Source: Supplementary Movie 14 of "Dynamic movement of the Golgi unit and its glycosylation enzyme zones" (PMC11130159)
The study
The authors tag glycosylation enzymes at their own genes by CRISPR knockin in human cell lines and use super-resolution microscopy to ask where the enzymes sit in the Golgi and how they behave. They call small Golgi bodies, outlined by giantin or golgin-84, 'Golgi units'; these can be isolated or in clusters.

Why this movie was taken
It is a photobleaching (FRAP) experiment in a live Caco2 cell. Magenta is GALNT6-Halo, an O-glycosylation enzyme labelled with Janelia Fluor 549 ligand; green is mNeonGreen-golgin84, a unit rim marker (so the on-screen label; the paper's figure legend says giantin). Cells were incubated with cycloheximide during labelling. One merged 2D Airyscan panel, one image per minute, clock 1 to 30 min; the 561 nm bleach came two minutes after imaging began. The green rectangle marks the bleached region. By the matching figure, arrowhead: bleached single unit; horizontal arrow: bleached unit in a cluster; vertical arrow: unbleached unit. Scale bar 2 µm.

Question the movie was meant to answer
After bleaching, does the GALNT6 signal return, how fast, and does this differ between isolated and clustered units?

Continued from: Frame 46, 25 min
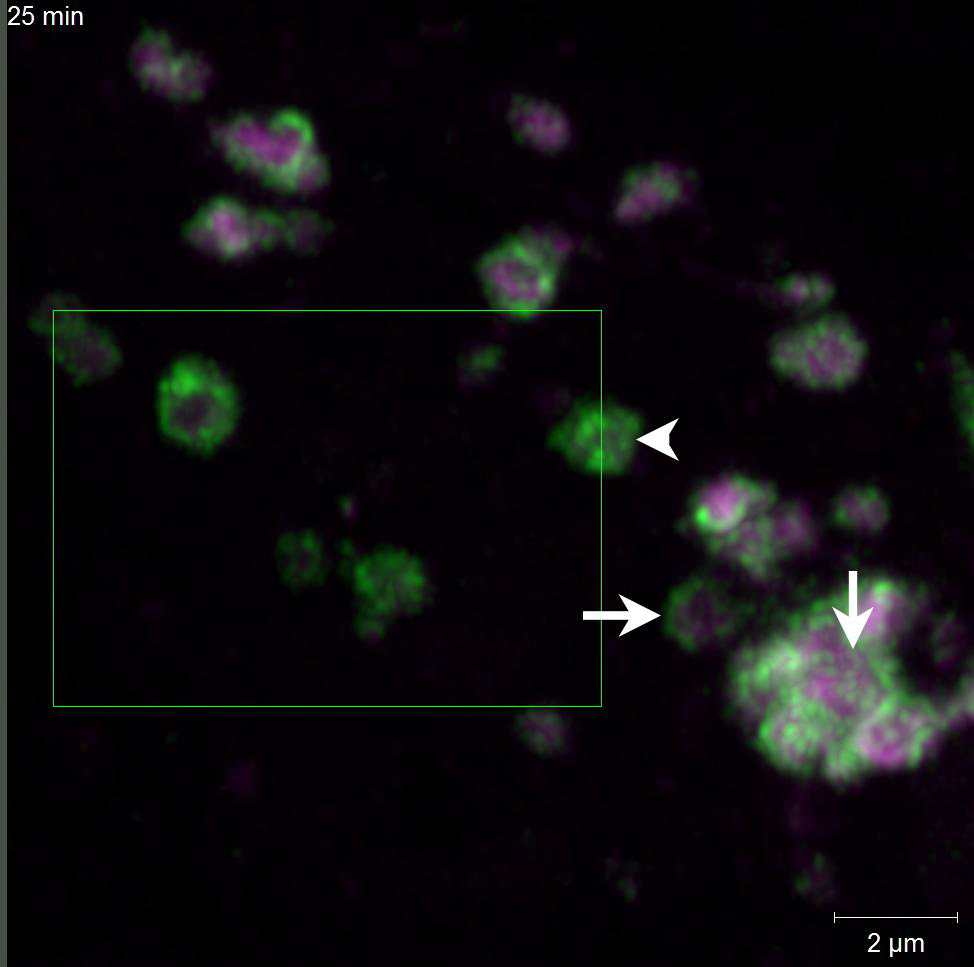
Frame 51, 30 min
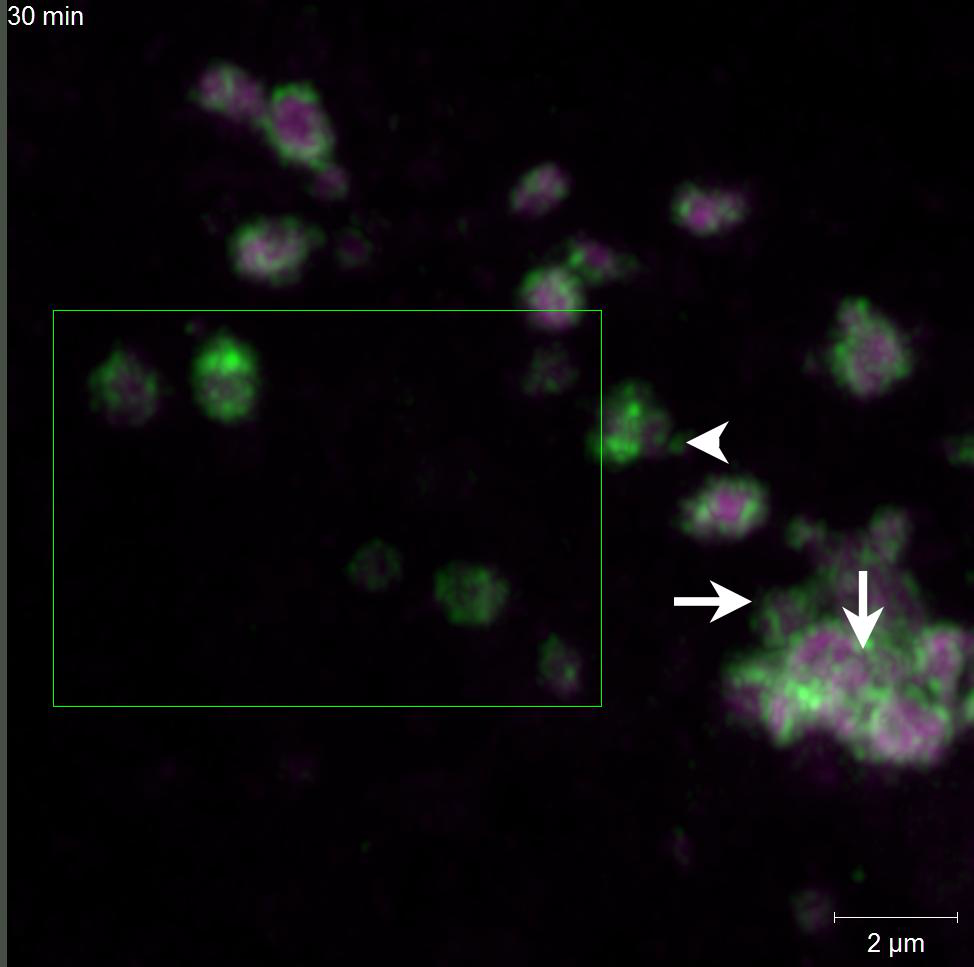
Twenty-eight minutes after the bleach, the isolated unit has recovered about 30% of its starting GALNT6 signal, roughly half of what unbleached units now show, and is still rising. It moves wholly out of the region, sends out a short golgin-84-positive protrusion at 29 min, and refills without visibly joining a labelled unit. The chain-end unit swings against the large labelled cluster at about 27 min and stays there to the end. Its GALNT6 is at least as high as at 25 min, but overlap now makes the extra gain hard to measure. Clustering gives no clear advantage in this cell.

The cluster exchanges whole units: the enzyme-rich unit of the former arm breaks away, while its dimmer companions bend down and join the lower mass. At 26 min a thin GALNT6-bearing strand nearly spans two unbleached units above the cluster, then disappears within a minute or two. Like the short tails at 8 and 14 min, it may be a transient tubule, one way enzyme could leave a unit, though transfer cannot be tested between two labelled units.

Overall, units move and touch within minutes, while their enzyme exchanges over tens of minutes. Most GALNT6 is probably retained or recycled locally, with a slow leak between units through small carriers, brief tubules or possibly the ER.

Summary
This Caco2 cell's Golgi consists of many small units, each holding GALNT6 within a golgin-84 rim. At clock 1 min all clear units carry enzyme. By 2 min the bleach has removed nearly all GALNT6 signal from the isolated and chain-end units but left their golgin-84, so the structures persist and their enzyme is probably present but dark. With synthesis blocked, refilling would mainly require labelled enzyme from other units.

Over the next 28 minutes the units tilt, travel and change partners. The chain-end unit keeps a labelled neighbour until about 24 min, also swings against the lower row at 17 min, and joins the large cluster at about 27 min. The isolated unit drifts out of the bleached region by 30 min. Meanwhile GALNT6 returns slowly to every bleached unit, with or without contact, as unbleached units dim. Units therefore rearrange within minutes but exchange enzyme over tens of minutes, probably because GALNT6 is mostly retained or recycled locally and leaks between units in small carriers, brief tubules or via the ER.

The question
GALNT6 does return, slowly and partly. The isolated unit goes from about 3% of its starting signal at 2 min to 10% at 10 min, 21% at 18 min, 24% at 25 min and 30% at 30 min, when it holds roughly half the signal of unbleached units. The clustered unit goes from about 11% (some of it neighbour glow) to about 26% at 25 min, when it stands apart. Neither reaches a plateau, so no recovery half-time can be estimated. Clustering gives no clear advantage. The rise is faint in the merged picture; compare the isolated unit's enzyme signal alone at 2, 10, 18 and 30 min. Golgin-84 stays level or declines, so it is not spill-over. Slow reactivation of the dye is not excluded by this movie alone, but in the companion XYLT2-Halo movie the isolated bleached unit stays almost black for 30 min apart from brief spots, which makes general reactivation or fresh labelling less likely. The movie answers clearly that return is slow and needs no visible contact, but only partly whether the rates differ: it marks one unit of each kind, unbleached units fade, and neighbours overlap the clustered unit.

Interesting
First, a unit just above the region, partly bleached by 2 min, pairs with richer partners, including at 10 min, and parts by 18 min still poor. This suggests tethering without mixing; I am fairly confident of the persistent difference. Photoconverting one partner, then depleting golgins, would test it.

Second, a bleached unit away from the cluster is double-lobed at 18 min, and two separate bleached bodies lie there by 25 min and still at 30 min. It may have divided, but a smaller body already touched it at 1 min, so two units may simply have parted. My confidence is low; fast 3D imaging with a membrane marker would decide.

Third, thin GALNT6-bearing tails about 1 µm long extend from a labelled unit at 8 and 14 min, and a strand nearly spans two unbleached units at 26 min; each is brief. They could be transient tubules that carry the slow exchange, or passing carriers. I am fairly confident they exist, but not of what they do. Imaging every second, with one of two such units bleached, would show whether enzyme crosses.

